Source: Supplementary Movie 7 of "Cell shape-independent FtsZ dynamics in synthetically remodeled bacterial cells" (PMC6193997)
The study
The authors grow living Escherichia coli in micron-sized holes moulded in agarose, so that the cells take on unnatural sizes and outlines, and examine the division protein FtsZ in them. The cells are treated with A22, which disrupts MreB and so the rod shape, and cephalexin, which blocks division by inhibiting FtsI.

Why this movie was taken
It is one of the time-lapses of FtsZ in square or rectangular cells. A single large, square-shaped cell stands upright in its hole and is viewed along its long axis, so the FtsZ structure at the division plane is seen face-on. The cell makes FtsZ-GFP (shown in grey) from an extra chromosomal copy, at about 30% of total FtsZ, alongside native FtsZ. Single panel, 59 frames, no printed clock. The methods give 2 s intervals for the time-lapses used for kymographs; that this applies here is likely but not stated. Imaging was at room temperature. Scale bar 1 µm.

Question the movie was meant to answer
How does the FtsZ-GFP signal behave over time around the perimeter of a square-shaped cell?

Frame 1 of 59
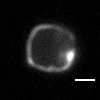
FtsZ, the bacterial tubulin homologue, has assembled along the inner membrane around this cell's whole division plane, or nearly so, even though the cell is a rounded square whose FtsZ ring is about 2.1 µm across, twice the width of a ring in a normal *E. coli* rod. In other work, FtsZ binds GTP and polymerises into short filaments that FtsA and ZipA tether to the membrane. These filaments treadmill, gaining subunits at one end and losing them at the other, and so carry the septal wall synthases around the cell. Here A22 has removed MreB's control of shape, and cephalexin blocks FtsI, so FtsZ can be watched without FtsI-driven septum closure. The test is whether its dynamics persist along flat sides and around corners.

FtsZ-GFP is unevenly distributed: one dense cluster sits on a side near a corner, a weaker enrichment marks another corner, and the side beyond the cluster is faint. The cluster may be many bundled filaments, or an aggregate, since the tagged protein is extra. The faint stretch may hold few filaments, or the ring may tilt out of focus there. The dim interior is probably cytoplasmic FtsZ, the pool that exchanges with filaments, plus out-of-focus light. One frame cannot show whether anything moves.

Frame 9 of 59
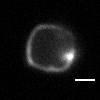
FtsZ is being redistributed within a ring whose outline stays put, as expected if filaments keep turning over on a fixed membrane track. At the corner opposite the cluster, the compact enrichment has lengthened into a stretch reaching up the adjoining side, while FtsZ thins around the next corner along and on the far side beyond it. The arc running from the cluster into its nearest corner has dimmed as well. If frames are 2 s apart, this took about 16 s. In other work, treadmilling at roughly 20–40 nm/s (PMC7840769) would carry a filament front a few hundred nanometres in that time, so the scale fits, but no single patch can be followed clearly enough to give a direction.

The dense cluster stays anchored but changes shape, from elongated along the membrane to broader, with a shoulder pointing into the cell. That could be bundled filaments peeling inward, or lying out of the focal plane. Its reshaping argues against a wholly rigid aggregate. The already faint side fades a little further, which bleaching could partly explain.

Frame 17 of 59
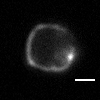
FtsZ is leaving the dense cluster, or at least the focal plane there, while the rest of the ring keeps rearranging. The cluster first rounds up as its inward shoulder shrinks, then contracts to a small core late in the interval, leaving a diffuse haze on its inner side. Bleaching alone would not pick out the cluster, which loses at least a quarter of its signal while the ring elsewhere holds its own. Bundled filaments are probably disassembling or sliding out of focus; the haze suits either, and this weakens the case for an inert aggregate.

On the side leading to the cluster's nearest corner, FtsZ gathers into a compact patch that brightens and fades within about five frames, near 10 s at 2 s per frame. It leaves a weaker enrichment some 200 nm closer to that corner. Filaments there probably bundled and came apart, or crossed the focal plane. Along the far side FtsZ first thins near the faint corner, then returns and reaches slightly beyond where it had been, by treadmilling or new recruitment. Filaments re-concentrate at the corner opposite the cluster, where the stretched enrichment becomes compact again, so a corner does not appear to exclude FtsZ. The stretch leading to the cluster's own side stays sparse.

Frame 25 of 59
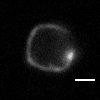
FtsZ continues to turn over on a ring whose outline is stable, and the clearest rearrangement is now on the side leading into the cluster's nearest corner. Filaments accumulate there almost in place, gaining about a quarter relative to the rest of the ring, and form a small inward-pointing bump midway through the interval. Only in the last few frames does the bump subside and the enrichment shift about 100 nm toward that corner. At 2 s per frame this late shift is near 25 nm/s, within the range reported for treadmilling, so filament growth toward the corner is plausible, but growth at one place and loss at another would look alike over so short a distance. The bump is probably a bundle lifting off the membrane or lying out of focus.

The cluster spreads along the membrane, then becomes stubby again with a dimmer core, without leaving its site. Its FtsZ may be redistributing locally rather than simply disassembling as I suggested earlier. The patch at the opposite corner softens again after reaching up its side. The far side's advance toward its faint corner has stalled, and the side beyond remains sparse. The ring dims by about a fifth overall, which fits bleaching.

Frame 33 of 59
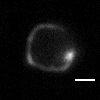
FtsZ filaments now fill the corner nearest the cluster, apparently from both directions, so this curved membrane does not block them. First, what remains of the enrichment on the adjoining side moves another 300 nm or so into the corner, dimming as it goes; at 2 s per frame that is about 40 nm/s. The arc joining the corner to the cluster then brightens beside the cluster first, and the edge of this new signal spreads outward around the bend by roughly 300 nm, near 20–25 nm/s. Both rates suit treadmilling, and filaments may be growing out of the cluster, though staggered assembly and loss remain possible. In *Bacillus subtilis*, treadmilling filaments often collide (PMC8079713), so opposite traffic on one stretch would not be unusual. Behind the first enrichment, the middle of the adjoining side empties.

At the opposite corner, FtsZ condenses into a compact patch midway, then spreads a little way up the next side. The persistence of FtsZ there hints at a favoured assembly site.

The far side's FtsZ retreats from its faint corner, reversing its earlier advance; disassembly or tilt could explain this. The cluster broadens inward but remains anchored.

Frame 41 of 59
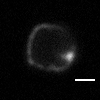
FtsZ filaments move on around the corner and away from the cluster. The arc they had just filled empties first beside the cluster and then farther out, while signal rises for a time on the adjoining side just behind the corner. Because the rear clears first, directional treadmilling away from the cluster becomes more likely than loss in place, though fresh assembly farther out would look similar. A small inward bump then forms on this side, and a gap begins to open toward the opposite corner.

A second front rounds the corner at the other end of the far side. FtsZ builds up along the far side first, then in the curve, then down the side leading to the opposite corner, and the sparse stretch ahead of it moves the same way. The front covers about 600 nm. If frames are 2 s apart, it travels at roughly 70–100 nm/s, faster than the 20–40 nm/s usual in living cells (PMC7840769), so several filaments assembling in sequence may contribute. The compact patch at the opposite corner fades meanwhile.

The cluster compacts, then extends an inward point late in the interval, again suggesting loosely attached or out-of-focus bundles. It still holds its site.

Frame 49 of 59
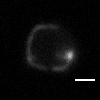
FtsZ filaments again bridge the corner nearest the cluster, this time advancing toward the cluster with their trailing end clearing behind them. The enrichment on the adjoining side strengthens and extends across the arc within a few frames, and the inward bump disappears. Filaments behind extend forward too, so the sparse gap between the two populations deepens and then travels roughly 250 nm toward the corner. At 2 s per frame that is about 15–20 nm/s, at or just below the low end of treadmilling rates. This is the reverse of the outward movement seen here before, so filaments of both orientations probably share this stretch; coordinated assembly and loss remain possible.

On the far side, FtsZ gathers by mid-interval into a band that ends abruptly before the faint corner. The band then dims from that end while signal builds nearer the corner before it. The weak signal beyond fades, leaving the faint corner and the next side nearly empty, through filament loss or tilt. The recurrent patch at the opposite corner strengthens again, then spreads up its side. The cluster's inward point loosens into haze, but its core stays put.

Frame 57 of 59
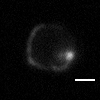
FtsZ filaments are lost along much of the far side while the ring reorganises around the corner before it. The band there clears within about four frames, beginning at its end near the faint corner, and leaves about 0.7 µm sparsely occupied. If frames are 2 s apart, the clearing edge runs at over 100 nm/s, too fast for ordinary treadmilling. This suggests near-simultaneous disassembly, although tilt could contribute; bleaching would not be this selective. Meanwhile, FtsZ condenses into a patch just around that corner, on the side leading to the recurrent corner patch, then spreads into a more even arc around the bend. The curve itself does not brighten before the patch appears, so local assembly or bundling is likelier than filaments arriving from the far side.

Beside the cluster, the gap on the adjoining side partly fills instead of travelling onward, and a small inward bump returns, so the directional motion I favoured there is not sustained. The recurrent corner patch strengthens once more, supporting a favoured assembly site. The cluster's inner haze broadens and then shrinks around a rounder, still anchored core. FtsZ thus remains dynamic on both flat and curved membrane, but this ring shows no steady circulation.

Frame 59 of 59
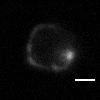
FtsZ reappears along the far side faster than filaments could treadmill there. In the last frame, a weak continuous band covers about 0.5 µm of the stretch that had just looked empty. If frames are 2 s apart, that exceeds 100 nm/s, several times the usual treadmilling rate. Filaments may have been recruited all along the side, or this part of the ring may have moved back into focus. The second option weakens my last reading that the band had disassembled.

On the side between that corner and the recurrent assembly site, FtsZ forms a second compact patch that persists over both frames, while the stretch beyond it thins, perhaps through local bundling. The recurrent corner patch stays put. Beside the cluster, the inward bump sharpens. The cluster's core dims slightly as its haze spreads, but it remains anchored.

Over the movie, FtsZ keeps rearranging on flat sides and corners alike; some shifts fit treadmilling, but none proves it.

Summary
FtsZ assembles GTP-dependent filaments that FtsA and ZipA tether to the inner membrane; in other work these filaments treadmill and guide septal wall synthesis. Here A22 removes MreB's shape control and cephalexin blocks FtsI, and the FtsZ ring keeps rearranging while its outline stays about 2.1 µm wide, with no evident constriction. The movie lasts about 116 s if frames are 2 s apart.

FtsZ starts almost continuous around the perimeter, with one dense cluster (frame 1). By frame 17 (about 32 s) the cluster has shrunk to a small core, but it later broadens again in place. By frame 33 (64 s) filaments fill the corner beside it. They then move outward onto the adjoining side, leaving the arc thin by frame 41 (80 s), and advance back across it by frame 49 (96 s), when a gap follows behind them. The far side loses FtsZ by frame 57 (112 s) and partly regains it by frame 59. The ring loses about two-thirds of its signal over the movie, probably mainly through bleaching; an untreated cell in the same study fades similarly.

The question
The movie answers this largely, but only locally. FtsZ-GFP redistributes around the perimeter, on flat sides and corners alike: enrichments form, shift, fade and re-form within tens of seconds. Directional episodes run both ways. Filaments shift toward the corner beside the cluster (frames 23–28), spread out of it (27–38), and advance toward it again with a gap behind (41–49). A separate front rounds the corner at the other end of the far side (35–41). Most of these move at about 15–40 nm/s if frames are 2 s apart, close to the 20–40 nm/s reported for treadmilling in living cells (PMC7840769); the last is faster, about 70–100 nm/s. The authors' legend calls this treadmilling, and the movie is compatible with it.

It does not prove it alone. The tracks are short, the whole ring shows no consistent direction beyond what random fluctuation could give, and the far side clears and refills too fast for treadmilling (frames 48–52 and 58–59). One side stays faint, so a full circuit cannot be followed.

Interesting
1. FtsZ holds a dense cluster at one site throughout, within about 50 nm, yet the cluster changes shape and extends haze inward. The authors' legend describes it as immobile filaments. In *B. subtilis*, immobile filaments have lifetimes similar to treadmilling ones, so staying in place need not mean being inert (PMC8079713). A partly dynamic aggregate or a tilted part of the ring is also possible. I am sure of the anchoring, not of its nature. Photobleaching the cluster and 3D imaging would separate these.

2. FtsZ stays enriched at the corner opposite the cluster in every frame, waxing and waning between about 1.4 and 1.9 times the ring's median. This corner and the one beside the cluster are the sharpest and the richest of the four, so curvature may favour assembly, but the cluster's glow and possible tilt confuse the comparison, and a local anchor would look the same. My confidence is moderate for the enrichment and low for its cause. Averaging FtsZ over many shaped cells, with FtsA or ZipA labelled, would test it.

3. FtsZ forms an inward bump on the side leading to the cluster's nearest corner (frames 20–22, then more weakly near frames 41 and 56–59). Bundles may lift off the membrane there, or the membrane may fold inward. My confidence is low, because defocus could mimic it. Imaging a membrane dye with FtsZ in 3D super-resolution would distinguish these.

